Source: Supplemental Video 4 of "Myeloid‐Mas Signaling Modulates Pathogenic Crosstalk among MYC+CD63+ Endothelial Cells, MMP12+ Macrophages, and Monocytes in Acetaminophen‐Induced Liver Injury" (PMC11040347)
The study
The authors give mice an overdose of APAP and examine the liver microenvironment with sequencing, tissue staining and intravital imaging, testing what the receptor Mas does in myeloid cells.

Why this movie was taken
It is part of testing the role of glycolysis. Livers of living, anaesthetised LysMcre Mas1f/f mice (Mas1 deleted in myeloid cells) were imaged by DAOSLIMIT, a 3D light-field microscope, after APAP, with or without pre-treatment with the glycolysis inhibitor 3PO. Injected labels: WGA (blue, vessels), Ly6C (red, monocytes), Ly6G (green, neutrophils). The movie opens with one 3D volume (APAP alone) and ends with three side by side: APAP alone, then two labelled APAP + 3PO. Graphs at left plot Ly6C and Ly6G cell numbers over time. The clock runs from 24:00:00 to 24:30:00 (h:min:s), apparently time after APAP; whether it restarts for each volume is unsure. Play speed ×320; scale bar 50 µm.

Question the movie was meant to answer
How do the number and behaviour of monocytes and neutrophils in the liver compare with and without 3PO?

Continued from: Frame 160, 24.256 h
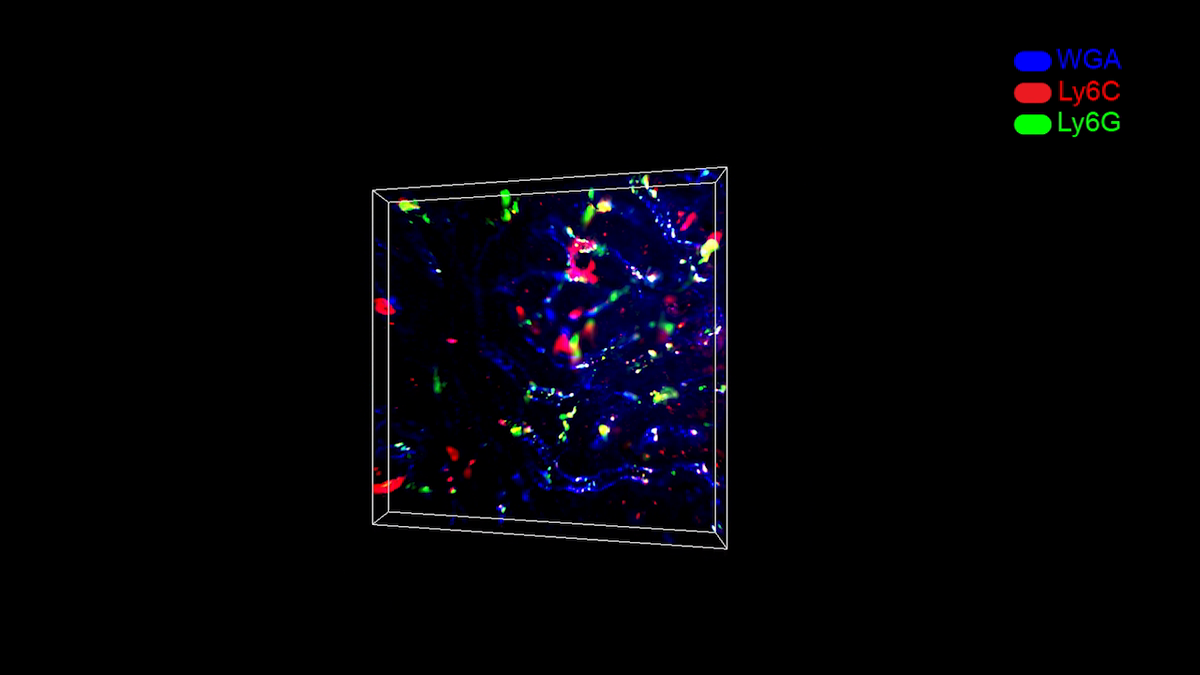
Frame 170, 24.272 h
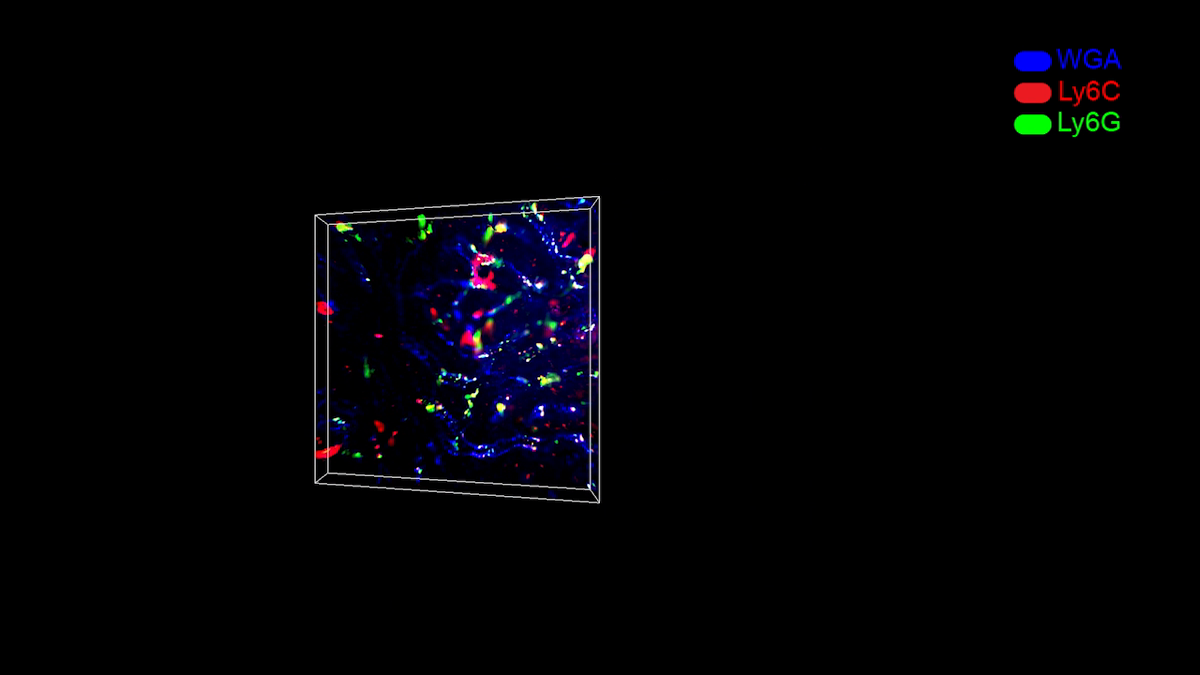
The injured liver still shows no new behaviour. Each Ly6C and Ly6G cell, including the Ly6G cell stretched along its vessel and the central Ly6C-Ly6G group, keeps its shape and neighbours while the held APAP-only volume shrinks and moves aside. The interval therefore says nothing about crawling, recruitment or 3PO.

One detail of the held moment bears on where cells lodge. The long vessel low in the volume, whose two walls are traced by WGA, carries many multi-label dots but few whole cells along its length, whereas stretched or clustered Ly6G and Ly6C cells sit along finer WGA-lined channels above it. In other liver inflammation studies, neutrophils arrest largely in narrow sinusoids, where slow flow and tight fit favour retention; that would probably explain the contrast, but a single moment cannot exclude fast-moving cells missed in the larger vessel.

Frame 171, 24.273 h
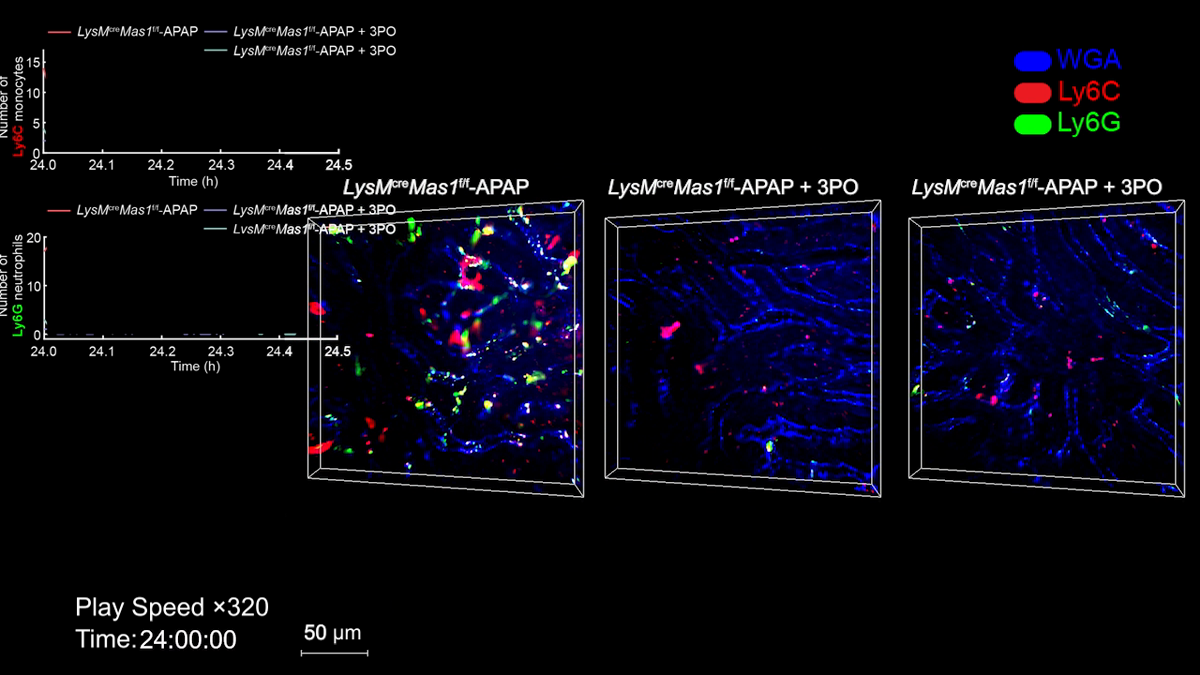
With 3PO pre-treatment, the injured liver holds far fewer neutrophils at the matched 24 h start. The clock has restarted, so this is a comparison of separate volumes, not a loss over time. Only one or two obvious Ly6G-bearing cells appear in each 3PO volume, against many in APAP alone, a gap well beyond the earlier 10-19 swings. Ly6C cells are also sparser and mostly small, though one larger cell or cluster remains in the first 3PO volume, so monocytes are not absent.

WGA outlines long, continuous sinusoids in both 3PO volumes, over much the same share of tissue as in APAP alone, with fewer multi-label dots; weak labelling therefore does not explain the missing cells. Clear vessels with few cells weaken my earlier idea that better perfusion alone explains where cells gather; the network may instead be less damaged, though the field could differ. In the study's companion movie, APAP-treated mice that keep myeloid Mas look similarly sparse, while another Mas-deleted volume without 3PO is crowded again.

3PO probably limits recruitment or retention, by acting on leukocytes, on endothelial adhesion or on the injury itself. Glycolysis need not be the only route: in human endothelial cells, 3PO lowers VCAM-1 and E-selectin even when PFKFB3 is silenced (PMC7055879). Motility under 3PO cannot yet be judged.

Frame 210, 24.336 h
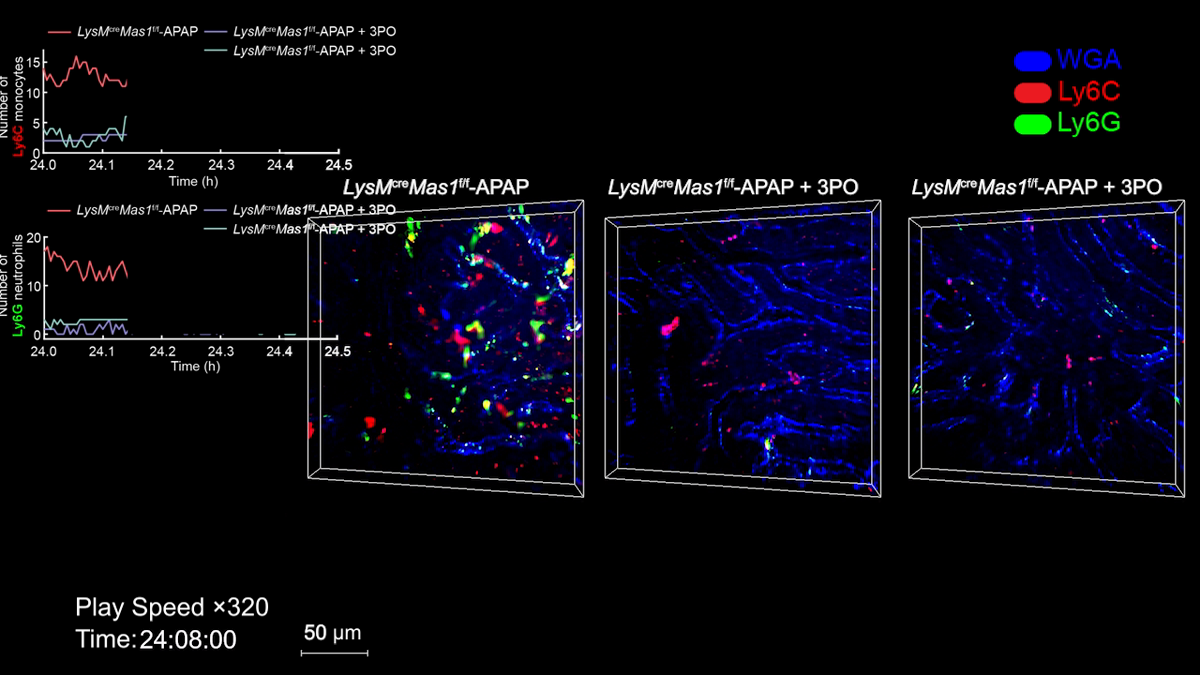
With 3PO, the liver stays sparsely populated by myeloid cells for eight minutes, so the low starting numbers were not a chance instant. Ly6G holds at 0-3 and Ly6C mostly at 1-4, against roughly 11-18 and 11-16 in the APAP-only volume, which replays its earlier crawling and regrouping. Ly6C rises to about 6 at the very end in the second 3PO volume, as a faint Ly6C body starts to emerge at its lower edge; one small body would not account for the whole rise.

The few cells present are mostly lodged: in the first 3PO volume the large Ly6C cell or cluster and the lower Ly6G cell barely move, and in the second a central Ly6C pair persists. A monocyte can still arrive and arrest. In the first volume, a Ly6C cell about 13 µm long appears within about 40 s, shortly before 24:04, against a WGA-lined sinusoid and then rocks and reshapes there for about four minutes; sudden arrival fits delivery by flow and capture better than crawling. Small Ly6C bodies in the second volume's lower sinusoids vanish within the first two minutes.

The sustained gap fits reduced recruitment or milder injury upstream more than slower crawling. Lodged cells also occur without 3PO, and too few remain to show whether motility itself falls.

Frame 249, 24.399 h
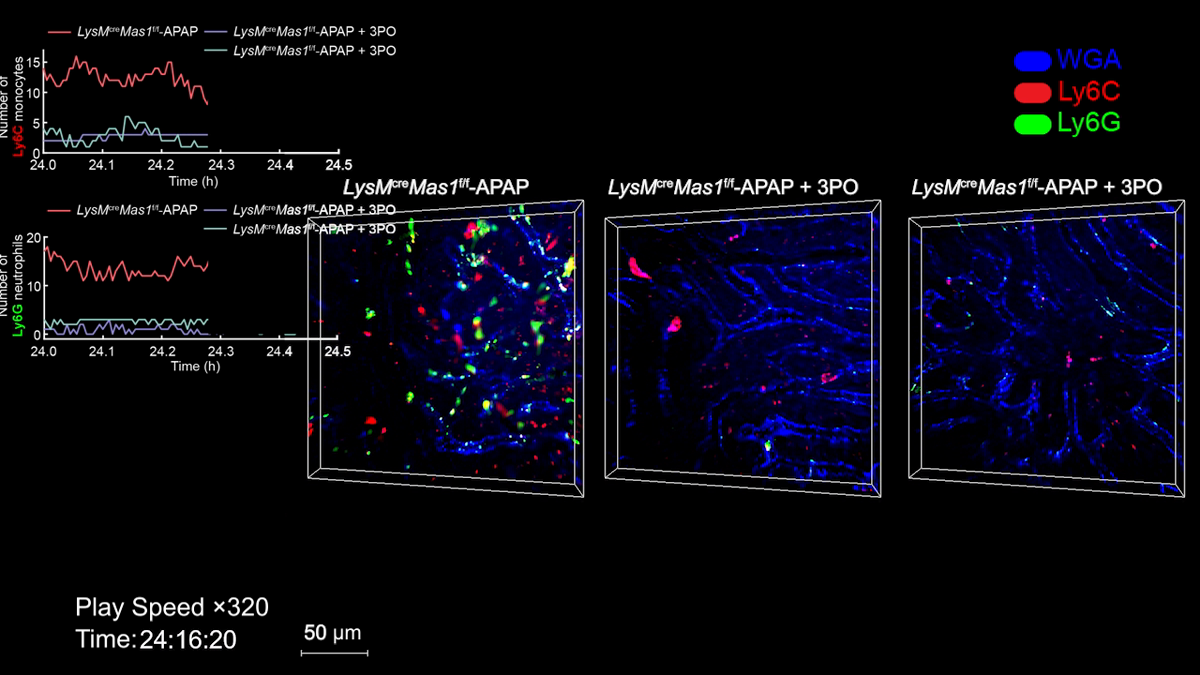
With 3PO, the few remaining monocytes can still travel, so the drug has not abolished motility. In the second 3PO volume, a Ly6C cell enters at the lower edge, reaches a fork between WGA-lined sinusoids, straddles it with a body about 19 µm long, and leaves down the other branch. It covers roughly 50 µm in just over three minutes, about 16 µm/min. Following the vessels while bending around their junction fits intravascular crawling better than drift in flow; monocytes patrolling other microvessels move at about 9-17 µm/min and also make hairpin turns (PMC5742122), although those are usually Ly6C-low cells.

In the first 3PO volume, a Ly6C cell enters at the edge and advances almost 20 µm in about seven minutes, compact before stretching, as slow amoeboid crawling would. The cell that had lodged on a nearby sinusoid is suddenly replaced, within 20-40 s, by one about 25 µm farther along the same vessel, which then stays put while dimming. That jump is too fast for crawling, so it probably let go, was carried by flow and arrested again, unless a second cell arrived. The large Ly6C cell and the lower Ly6G cell stay lodged.

Ly6C in the second volume stays at 4-6 during the transit, perhaps partly because this patchy cell is counted in pieces, then returns to about 1. Ly6G remains at 0-3 with 3PO, against about 11-16 in APAP alone, which replays its earlier turnover. Reduced recruitment or retention, possibly through milder injury, therefore remains likelier than paralysed cells.

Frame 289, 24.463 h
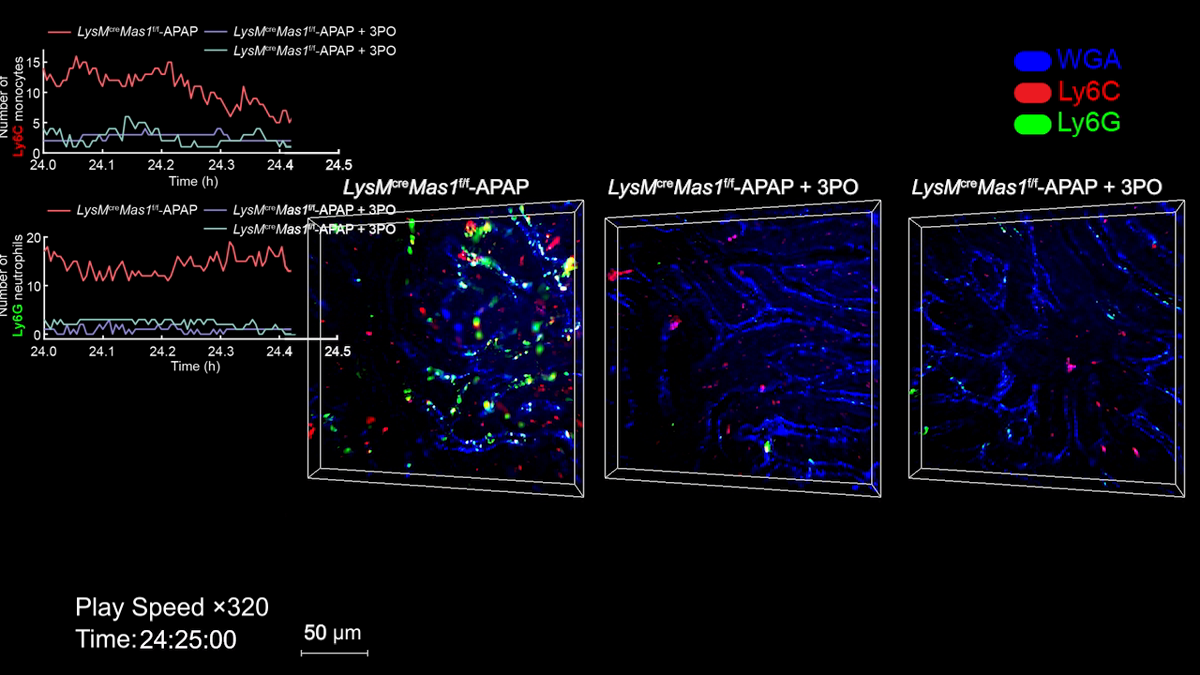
With 3PO, a monocyte in the injured liver can reverse course, strengthening the case that its crawling machinery still works. In the first 3PO volume, the Ly6C cell that had advanced inward shortens, re-extends toward the edge and moves back about 15 µm, mostly within four minutes. That pace and reshaping fit amoeboid crawling better than flow. Its larger Ly6C neighbour stays in place but shrinks and dims, perhaps by shifting in depth; the Ly6C cell that had lodged farther along a sinusoid also fades to small pieces, while the lower Ly6G cell remains lodged. In the second volume, the central Ly6C pair persists, and a Ly6G cell appears late at the edge, so neutrophil entry is probably rare rather than abolished.

The treatment gap is now uneven. Ly6G stays at 0-3 with 3PO against roughly 13-19 without it, whereas APAP-only Ly6C falls to about 5-6 after one brief rebound, approaching 3PO counts of about 1-4. That fall replays the earlier dip, when shallower sampling probably hid deep Ly6C cells, so scarce neutrophils are the firmer difference here; the monocyte gap depends more on timing and depth.

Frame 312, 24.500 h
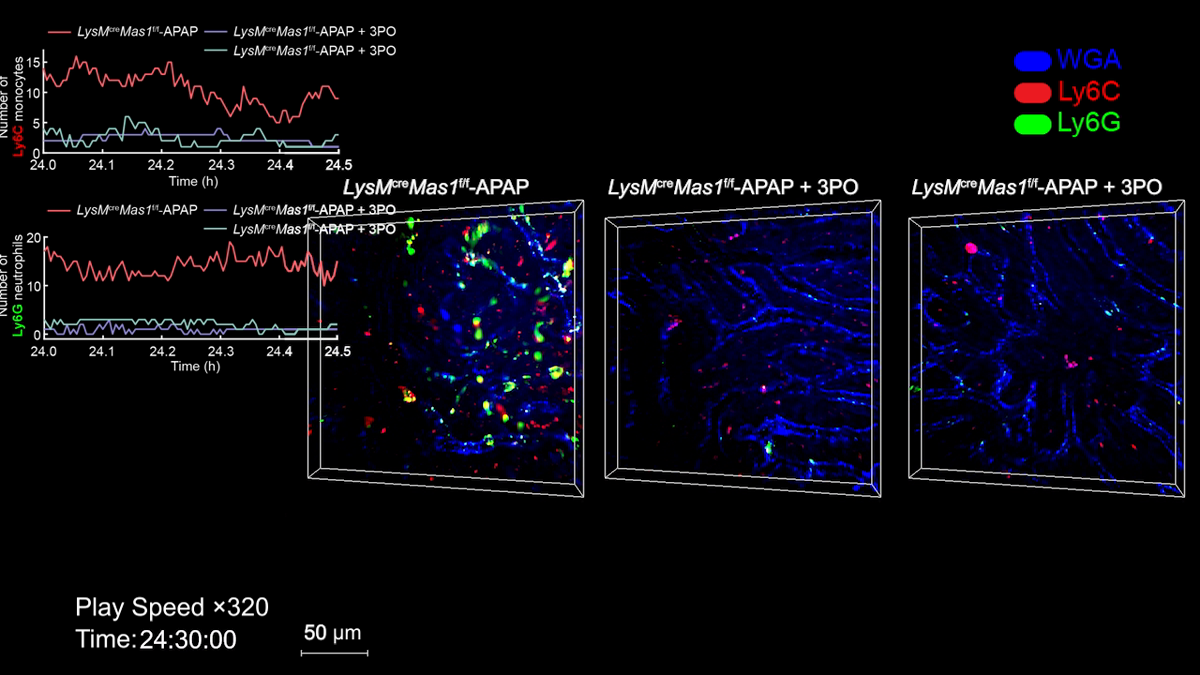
With 3PO, the injured liver can still capture a monocyte from blood, but such arrivals stay rare. In the second 3PO volume, a round Ly6C cell about 10 µm across appears within 40 s and holds its place for the last minute; sudden arrival already rounded fits delivery by flow and arrest better than crawling. The central Ly6C pair stays lodged, while the Ly6G cell at the edge fades, so its entry was brief. In the first 3PO volume, the Ly6C cell that had turned back disappears at the edge, completing its exit.

Without 3PO, Ly6C rebounds from about 5 to 11 and ends at 9, replaying the earlier recovery, so the monocyte gap reopens against 1 and 3 in the two 3PO volumes, the 3 including the new arrival. Ly6G ends at 15 against 1 and 2.

3PO therefore probably limits accumulation of both cell types, neutrophils most consistently, without abolishing movement or arrest. With one untreated volume, reduced recruitment cannot be separated from milder injury.

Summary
In the APAP-injured liver, neutrophils and monocytes lodge along sinusoids, crawl and leave. Without 3PO, Ly6G and Ly6C cells were already abundant at 24:00 on the movie's clock. Over the first five minutes, a Ly6C cell crawled about 19 µm inward, rounded up and turned back to leave. Other cells, including a round double-positive one, stayed lodged. Ly6G fluctuated between about 10 and 19. Ly6C stayed near 11-16 until about 24:13, fell to about 5 near 24:24, recovered to 11 near 24:29 and ended at 9. These swings ran opposite in the two populations and followed drifts in imaged depth, so they are probably partly sampling rather than wholesale exchange.

The side-by-side section replays this half hour beside two 3PO volumes. These had few myeloid cells from the start and long, continuous WGA-lined sinusoids. Ly6G stayed at 0-3 and Ly6C mostly at 1-4, with a rise to 4-6 between about 24:08 and 24:12. Monocytes still crawled, reversed, rounded a sinusoid fork at about 16 µm/min, or arrested, so 3PO probably limits accumulation without abolishing movement.

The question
The movie answers partly: clearly for number in these volumes, weakly for behaviour. With 3PO, neutrophils are several-fold scarcer throughout. Monocytes are also fewer, although the gap narrows during the APAP-only dip near 24:24. The side-by-side frames at 24:08:00 and 24:30:00, with their graphs, show this best. The low numbers were present when imaging began, so their cause lies earlier.

Lodging and crawling occur in both conditions, but too few treated cells remain to compare speeds. Every volume lacks myeloid Mas, so Mas's role is not tested here. In the study's companion Supplemental Video 3, another Mas-deleted volume without 3PO again holds many neutrophils (about 7-16), while Mas-floxed mice given APAP hold 1-4; the 3PO volumes resemble the latter. Unknown animal numbers and a systemic drug leave recruitment, retention and milder injury unresolved. 3PO also suppresses endothelial adhesion molecules independently of PFKFB3 in human cells (PMC7055879), so the effect cannot be assigned to leukocyte glycolysis.

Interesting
1. Sinusoids look more continuous with 3PO. The drug may reduce vascular or hepatocyte injury, making low recruitment secondary. Confidence is moderate for the difference and low for the cause. Test by measuring APAP-protein adducts, ALT, necrosis and dextran perfusion, delaying 3PO until injury is established, and comparing with glycolysis blocked only in myeloid cells.

2. Multi-label dots line vessels without 3PO and are fewer with it. They could be neutrophil fragments, platelets coated with debris, or antibody captured by endothelium or Kupffer cells. Confidence is moderate that they differ and low on identity. Test with isotype controls, platelet and Kupffer-cell labels, and genetically labelled neutrophils.

3. Near the end of the untreated recording, a Ly6C cell moved about 13 µm onto Ly6G-bearing bodies until its outline surrounded several Ly6G spots. A monocyte may be contacting or clearing a neutrophil; other APAP work links Ly6C-high monocytes to neutrophil activation and apoptosis (PMC5451509). Confidence is moderate for the approach and low for uptake, because depth overlap would look alike. Test with an apoptosis reporter, genetically labelled neutrophils and higher axial resolution.

